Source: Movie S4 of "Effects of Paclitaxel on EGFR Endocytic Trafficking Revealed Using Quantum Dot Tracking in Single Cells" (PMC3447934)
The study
The authors label EGF receptors on living human lung carcinoma A549 cells with biotin-EGF and streptavidin quantum dots (655 nm), warm the cells to 37°C to start uptake, and track the labelled vesicles in control cells and in cells treated with the microtubule-stabilizing drug paclitaxel.

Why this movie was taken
It is the example of single-particle tracking used to explain how trajectories are analysed. It is a single-panel, magnified view of part of one cell in epifluorescence (60X oil objective). Grey-level bright spots are quantum-dot fluorescence, reporting EGF-receptor complexes in endocytic vesicles. The cyan line is the path of one tracked vesicle, drawn by the ImageJ Particle Tracker plugin; it is not a fluorescent signal. Recording was generally at 10 frames per second, with 267 nm per camera pixel; the movie appears enlarged. No clock or scale bar is visible in the frames supplied. Whether this cell was control or paclitaxel-treated is not stated.

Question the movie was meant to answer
How does a single vesicle carrying labelled EGF receptors move inside a living cell over time?

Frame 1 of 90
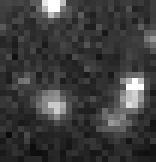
In this A549 lung carcinoma cell, EGF receptors that bound biotin-EGF at the surface have been tagged with streptavidin quantum dots, so each bright spot probably marks an endocytic vesicle carrying one or more receptor complexes. In other work, ligand-bound receptors dimerize, enter largely through clathrin-coated pits and reach early endosomes. From there they are recycled or sorted through late endosomes to lysosomes. Dynein carries endosomes inward along microtubules and kinesins carry them outward, with pauses and confined jiggling between runs. The experiment follows one vesicle to see which of these motions it makes; paclitaxel matters because it stabilizes the tracks.

At this moment the cargo is already gathered into a few discrete, well-separated spots within a patch of cytoplasm about 7 µm across, if each block is one camera pixel. Their unequal brightness suggests different quantum-dot loads, although focus and blinking also contribute. The elongated signal could be two adjacent vesicles or one stretched endosome, since optical blur sets the apparent size. One still frame cannot separate internalized vesicles from receptor clusters at the membrane, nor transport from rest. No trajectory is drawn yet, and the space between the spots holds no clear cargo.

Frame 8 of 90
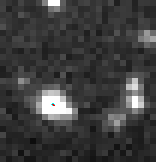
The tracked vesicle is staying put, probably tethered or caged by cytoskeleton and neighbouring membranes rather than being carried by a motor. Its path folds back on itself within about 0.15 µm. If playback matches the 10 frames per second recording, this spans about 0.7 s, when a sustained microtubule run at the roughly 1 µm/s seen in other work would have covered about 0.7 µm. Localization error contributes to such small jitter, so the true motion may be smaller still.

The vesicle's signal dims, brightens, dims and brightens strongly again within tenths of a second, too fast for receptor cargo to be gained and lost repeatedly. The recovery at frame 4 is shared, because the neighbouring cargo sharpens and brightens at the same moment, so a focus or cell-height change explains it. The dip at frame 6 is the vesicle's own, which fits quantum-dot blinking. The lone spot beside the pair likewise vanishes for the single frame 5 and returns in place. The new shoulder on one side of the vesicle could be a second emitter or a neighbouring vesicle.

The elongated signal now shows two peaks whose relative brightness changes, favouring at least two dot-bearing sites. The lower one jumps sideways by about 0.25 µm at frame 7 and has swung part-way back by frame 8, so it is probably a tethered vesicle or two emitters taking turns.

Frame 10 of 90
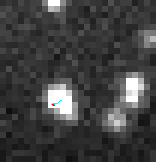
The tracked vesicle probably leaves its confined site and takes a short step, as if a motor had engaged a nearby microtubule or a tether had let go. Its path, still folded on itself a frame earlier, now extends roughly 0.45 µm toward the paired vesicles. If that is one recording interval, the apparent speed is about 4 to 5 µm/s. That is faster than most endosome transport but within the bursts of up to about 8 µm/s reported for early endosomes elsewhere (PMC3167862).

The signal's trailing edge does withdraw, but its leading edge barely advances and its outline changes. A second emitter in or beside the vesicle, changing brightness, could therefore shift the tracked centre and exaggerate the step. Only continued movement in this direction would establish a motor run.

The lower paired site has settled back to where it was before its jump at frame 7, and the dimmer partner brightens to match it, supporting blinking of separate dots. A faint spot near the tracked vesicle vanishes within one frame, probably by blinking off or leaving focus.

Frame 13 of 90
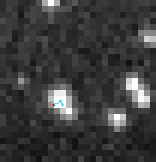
The tracked vesicle does not continue its step. Its path turns sharply, roughly at right angles, moves about 0.25 µm and then barely advances, which weakens the idea of a motor run begun at frame 10. The vesicle's signal now separates into a shrinking main body and a distinct second peak on the side the path turns toward. Two emitters, in one endosome or in touching vesicles, could pull the tracked centre that way as the main one dims.

The paired sites move independently. The upper one holds still while the lower one shifts sideways roughly 0.5 µm between frames 10 and 12, then stops. At 10 frames per second that is over 2 µm/s, compatible with a brief motor-driven hop. However, this site made a smaller jump in the same direction at frame 7 and came back, so a tethered endosome swinging about an anchor, or two emitters taking turns, fits at least as well as transport. Their separate behaviour strengthens the case for two vesicles.

A faint spot on the far side of the tracked vesicle appears and persists for two frames, probably a dot blinking on or cargo entering focus.

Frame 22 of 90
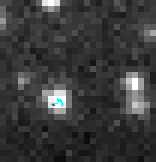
The lone vesicle beside the pair loses its signal, probably because its quantum dots blink off. It dims and spreads slightly at frames 19 and 20, so focus may contribute, but it then drops to background in a single frame while neighbouring cargo stays visible. It did the same for one frame at frame 5 and came back in place, which favours blinking over departure. Nothing shows its cargo moving away, fusing or being degraded.

The tracked vesicle remains confined. Over about 0.9 s at 10 frames per second, its path retraces the last leg and slightly overshoots the bend, by roughly 0.25 µm. The side peak fades, returns and fades again, so changing emitter brightness probably adds to this back-and-forth on top of real jiggling.

The paired site that hopped earlier dims and shifts back by about 0.25 µm, making a tethered or swinging endosome likelier than directed transport, though motor reversal is possible. The faint spot beyond the tracked vesicle nearly vanishes, then returns in the same place, consistent with blinking on a stationary vesicle or membrane cluster.

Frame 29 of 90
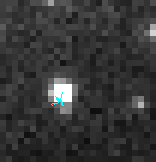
The tracked vesicle stays confined until frame 28, then probably makes an abrupt short displacement. For about 0.6 s its path only adds a leg under 0.27 µm long, but in the next frame the main body shifts by roughly 0.4 µm, directed away from the side peak. The side peak stays put and dims, so the main body's shift supports two separate dot-bearing sites and real movement, not just a brightness-weighted centre. A motor pull or a released tether could cause it, but one step does not establish a run.

The tracked vesicle and the pair blur together, then sharpen together by frame 27, so shared focus or cell-height changes contribute to brightness here.

At frame 29, one paired site and the faint spot vanish and the other paired site dims, without widening. Coincident blinking would explain this. A missed stretch of recording is also possible, because the newly drawn path bends within this one interval as if it joined more than two tracked positions; the true speed is therefore uncertain.

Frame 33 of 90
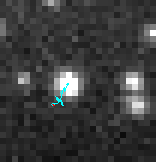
The tracked vesicle has probably made a short motor-driven run and then paused. It keeps the general heading of its frame 29 step, advancing in two pushes around a near-stall at frame 31, then barely moves from frame 32 to 33. Since frame 28 it has moved roughly 0.8 µm, or about 1.6 µm/s at 10 frames per second. The vesicle's whole bright body shifts with the path while nearby cargo stays nearly still, so brightness weighting or cell drift is unlikely to explain it. A brief dynein or kinesin run is plausible, but cell polarity is unknown, and elastic recoil of a released tether remains possible.

The side peak does not travel with the body and fades by frame 32, consistent with a separate site left behind, though its dot may have blinked off.

The faint spot returns at frame 30 and the missing paired site by frame 33, both in place, so blinking explains their loss at frame 29. Skipped recordings remain possible because the tracked path bent within that interval, and would make the true speed lower.

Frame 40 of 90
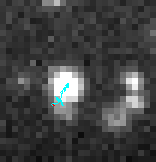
The tracked vesicle stays paused at the end of its run, probably held by a tether or crowded cytoskeleton. Its motors may have let go, or may still be pulling without winning, as reported for paused vesicles in other cells (PMC12937800). For about 0.7 s at 10 frames per second, its path only thickens within roughly 0.15 µm, and it does not fall back to its starting site. This fits a cycle of confinement, short run and renewed confinement.

From frame 37 the vesicle's signal brightens and broadens, and a dimmer tail of signal persists where the side peak was before the run. That position favours the same left-behind site blinking back on, although cargo entering focus or a stretched part of one endosome remains possible. Nothing shows a fusion event.

Beside the nearer paired site, a diffuse spot appears at frame 38, vanishes, then returns at frame 40. It lies where the lone vesicle lost its signal by frame 21, so this is most likely the same vesicle, still in place, with its dots blinking back on and perhaps slightly defocused. Cargo at the edge of the area fades as the tracked vesicle brightens, so a uniform brightness change cannot explain both.

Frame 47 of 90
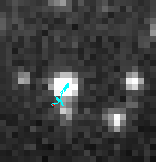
The tracked vesicle remains paused, probably held by a tether or crowded cytoskeleton. Its path gains almost nothing over about 0.7 s at 10 frames per second, bringing this pause to roughly 1.4 s, longer than the preceding run.

The tail of signal near the run's origin sharpens by frame 45 into its own peak, about 1.2 µm from the vesicle's centre. This favours a separate receptor-bearing site over a stretched endosome, although the faint bridge between them could be overlapping blur or a thin membrane tubule.

The lone vesicle and the lower paired site sharpen at the same time, while the upper paired site stays sharp throughout. A small focus or cell-height change probably brought deeper or shallower cargo into view, so the brightening need not mean cargo gain. The lone vesicle stays put. The lower paired site shifts about 0.2 µm toward it by frame 46, then almost vanishes at 47 without widening, more consistent with blinking than fusion.

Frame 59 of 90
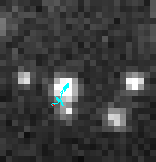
The tracked vesicle is still held at the end of its run, probably tethered or caged. Its path shows no clear growth for about 1.2 s at 10 frames per second. Its bright body scatters by only about 0.05 µm, little more than neighbouring stationary cargo, so it is genuinely held and the pause does not rest only on the tracker. The pause now totals about 2.6 s, against roughly 0.5 s of running.

The neighbouring site near the run's origin merges with the vesicle by blur around frames 53 to 57, then stands out as a bright separate peak about 1 µm away. It wanders by no more than about 0.25 µm without a sustained approach, so a nearby confined vesicle or an adjoining endosomal subdomain fits better than fusion.

The lower paired site is bright from frame 48 to 50, absent at 51, back at 52 and varying until 58, then absent again at 59. It returns to nearly the same place each time, strengthening the case for blinking on stationary cargo. The apparent chain it makes with the upper site and the lone vesicle need not be a membrane tubule.

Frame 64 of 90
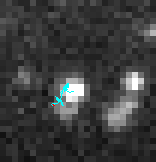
The tracked vesicle breaks out of its long pause and makes a new short displacement, probably because a motor has engaged another microtubule or a tether has let go. It holds its place through frame 62, bulges at 63 toward the neighbouring pair, and by 64 its trailing edge has withdrawn and its centre has moved roughly 0.4 µm. At 10 frames per second, that gives just under 4 µm/s, but the newly drawn path bends within this interval, so playback may skip recordings and the true speed may be lower. The upper paired site barely moves, so cell drift is unlikely; a brightness change between unresolved emitters could still add to the shift. The path turns sharply from the earlier run, fitting a switch of track or release of a tether better than resumption of that run.

The site near the earlier run's origin disappears at frames 60, 61 and 63, returns between, and stays behind as the vesicle leaves. That favours a separate, blinking site and weakens the idea of an adjoining subdomain of the same endosome.

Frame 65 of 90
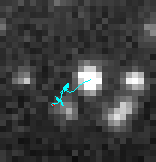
The tracked vesicle keeps travelling, making the step at frame 64 the start of a real directed excursion, probably along a microtubule. Its whole bright body relocates roughly 0.9 µm toward the upper paired site and leaves its old position dark, so the brightness-shift alternative I allowed at frame 64 is now unlikely. The upper paired site and the faint spot on the far side hold their places, which rules out cell drift.

At 10 frames per second this would be about 9 µm/s. In other cells early endosomes usually average 1 to 2 µm/s on long runs, with dynein-dependent bursts of up to about 8 µm/s (PMC3167862), so this is at or just beyond the extreme. Elastic recoil or a sliding or bending microtubule could add speed. However, the newly drawn path again bends partway, implying more than one tracked position, so this interval probably spans several recordings and the true speed is lower.

The site near the earlier run's origin stays behind as a dim, isolated spot, strengthening its identity as separate cargo. The vesicle remains about 2 µm from the upper paired site, with no sign of contact.

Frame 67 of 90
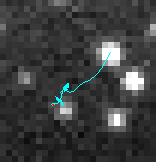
The tracked vesicle continues its long directed run, most likely motor-driven along a curved microtubule or across onto a crossing one. It advances by about 0.3 µm at frame 66, then about 1.2 µm by 67. It is now about 2.5 µm from its long pause, and its compact, bright body moves as a unit, so its receptor cargo appears to travel together.

The last displacement would require about 12 µm/s at 10 frames per second, above even the bursts of up to about 8 µm/s reported for early endosomes (PMC3167862). Its newly drawn path curves within that one interval, strengthening the case that some displayed frames span several recordings; a sliding microtubule could still add speed.

The vesicle veers past the upper paired site and stays about 1.7 µm away, so the approach noted at frame 65 was not targeting or docking. The other cargo stays near its earlier positions, while the lone vesicle dims and re-brightens and the lower paired site disappears again, fitting further blinking.

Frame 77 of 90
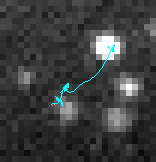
The tracked vesicle ends its long run and returns to confinement, probably because its motors detach or stall, or because a tether or crowded cytoskeleton catches it. It advances another 0.4 µm at frame 68, about 4 µm/s at 10 frames per second, then settles back by roughly 0.1 µm at frame 69. From there to frame 75 its body barely moves and its path only folds back by about 0.3 µm. By frame 77 it shifts sideways by about 0.25 µm. It stays some 2.6 µm from the earlier long pause, so recoil to that site is not seen. This repeats the pattern of pause, run and pause.

The lone vesicle and the site near the first run's origin dim and widen, while the tracked vesicle stays compact and brightens. A focus or cell-height change affecting cargo at different depths would explain this better than blinking alone. The upper paired site dims as its centre drifts about 0.25 µm toward its partner, possibly tethered motion or changing emitter brightness. The lower paired site lights up again around frame 69, and more weakly at 73 and 74, in its usual place.

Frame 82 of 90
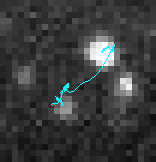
The tracked vesicle remains loosely confined after its long run, creeping slowly as if its tether or cytoskeletal cage allows some slack, or as if a weakly engaged motor is pulling it. Its path gains a short hook, and its centre moves roughly 0.3 µm over about 0.5 s at 10 frames per second, under 1 µm/s, without retracing the run. By frames 81 to 82 the whole bright body has moved. The lone vesicle and the faint far spot hold their places, so cell or stage drift does not account for the creep.

The vesicle's signal dims at frames 78 and 79, with the brightest part switching sides, then recovers at 80. Several unsynchronized, blinking quantum dots in one endosome would explain this and add error to the path; cargo loss would not reverse so quickly.

The lone vesicle disappears at frame 80, returns at 81 in place and nearly vanishes at 82, so blinking contributes more there than I allowed at frame 77.

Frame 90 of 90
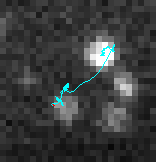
The tracked vesicle ends the movie confined again: its slow creep stalls, probably because a tether or crowded cytoskeleton holds it without effective motor pulling. Its path adds only a small knot of about 0.2 µm over roughly 0.8 s at 10 frames per second, and its bright body stays in place.

The upper paired site brightens sharply at frames 86 and 87, then dims by 89 without relocating. The tracked vesicle shows no matching swing, so quantum-dot blinking fits better than shared focus or cargo gain. The lone vesicle returns at 83 and persists, broad and dim, suggesting slightly defocused cargo that stayed there throughout.

Overall, this vesicle shifts about 3 µm from its start, mostly in one brief run between frames 63 and 68, and otherwise jiggles locally. That intermittent pattern fits motor transport interrupted by tethering, although its fastest speeds remain uncertain. One path cannot reveal the motor, the vesicle's destination or any paclitaxel effect.

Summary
In this A549 cell, EGF receptors tagged with quantum dots sit in discrete spots, probably endocytic vesicles. In other work, such vesicles are moved along microtubules by dynein and kinesins and pause when tethered or obstructed, sometimes with motors still engaged (PMC12937800). The tracked vesicle fits that pattern. If playback is 10 frames per second, it stays within about 0.5 µm until frame 28 (2.7 s), advances about 0.8 µm by frame 33 (3.2 s), then pauses for about 3 s. Between frames 63 and 68 (6.2 to 6.7 s) it travels nearly 3 µm along a smooth curve, then stays confined, creeping slowly, until frame 90 (8.9 s). Neighbouring cargo mostly stays local and flickers, largely from quantum-dot blinking with some shared focus changes. The lone vesicle beside the pair, for example, is dark from frame 21 to 37 and reappears in the same place.

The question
The movie answers this partly. This vesicle alternates confinement with brief directed movement: it is confined in frames 1 to 28, apart from a short step at frame 10, and in frames 33 to 63 and 68 to 90. It runs in frames 28 to 33 and 63 to 68. About 10 of 89 intervals produce most of its roughly 3 µm displacement. Frame 65 is the strongest evidence, because the whole bright body has left its old site while neighbours hold still.

Speed is less clear. At 10 frames per second, the first run averages about 1.6 µm/s and the second about 6 µm/s, with single steps of about 9 and 12 µm/s. Published early-endosome bursts reach about 8 µm/s, and 3 µm passages up to 6 µm/s (PMC3167862), so the run average is extreme but possible while the fastest step is not. The path bends within several single intervals (frames 29, 64, 65 and 67), so playback probably skips recordings, at least in places. The study's long control and paclitaxel movies also show far fewer frames than were acquired: their clocks advance 30 s per frame, although acquisition is described as every 1 s. The times here are therefore best read as minima and the speeds as maxima. The movie does not show the motor, the microtubules, the destination or any paclitaxel effect.

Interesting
First, a receptor-bearing site beside the tracked vesicle stays behind as it leaves (frames 29 to 33, and still visible at 65 and 90). This could be endosome fission separating receptor cargo, or two vesicles that merely lay close together. I favour the second, with low confidence. Two-colour super-resolution imaging with an endosomal membrane marker would separate them.

Second, the long run bends smoothly and passes the upper site at about 1.7 µm without stopping. The vesicle may follow one curved microtubule or switch between tracks. Directed movement is likely; the track is a guess. Imaging labelled microtubules, with nocodazole or dynein inhibition, would test it.

Third, the tracked vesicle is dim in frames 1 to 3 but among the brightest later, including after frame 37, when edge cargo fades. Part of the early dimness is shared defocus, since neighbouring cargo sharpens with it at frame 4. It may gain cargo, though blinking or focus is at least as likely, so confidence is low. Fast 3D imaging with a non-blinking EGF label and a Rab5 marker would distinguish these.

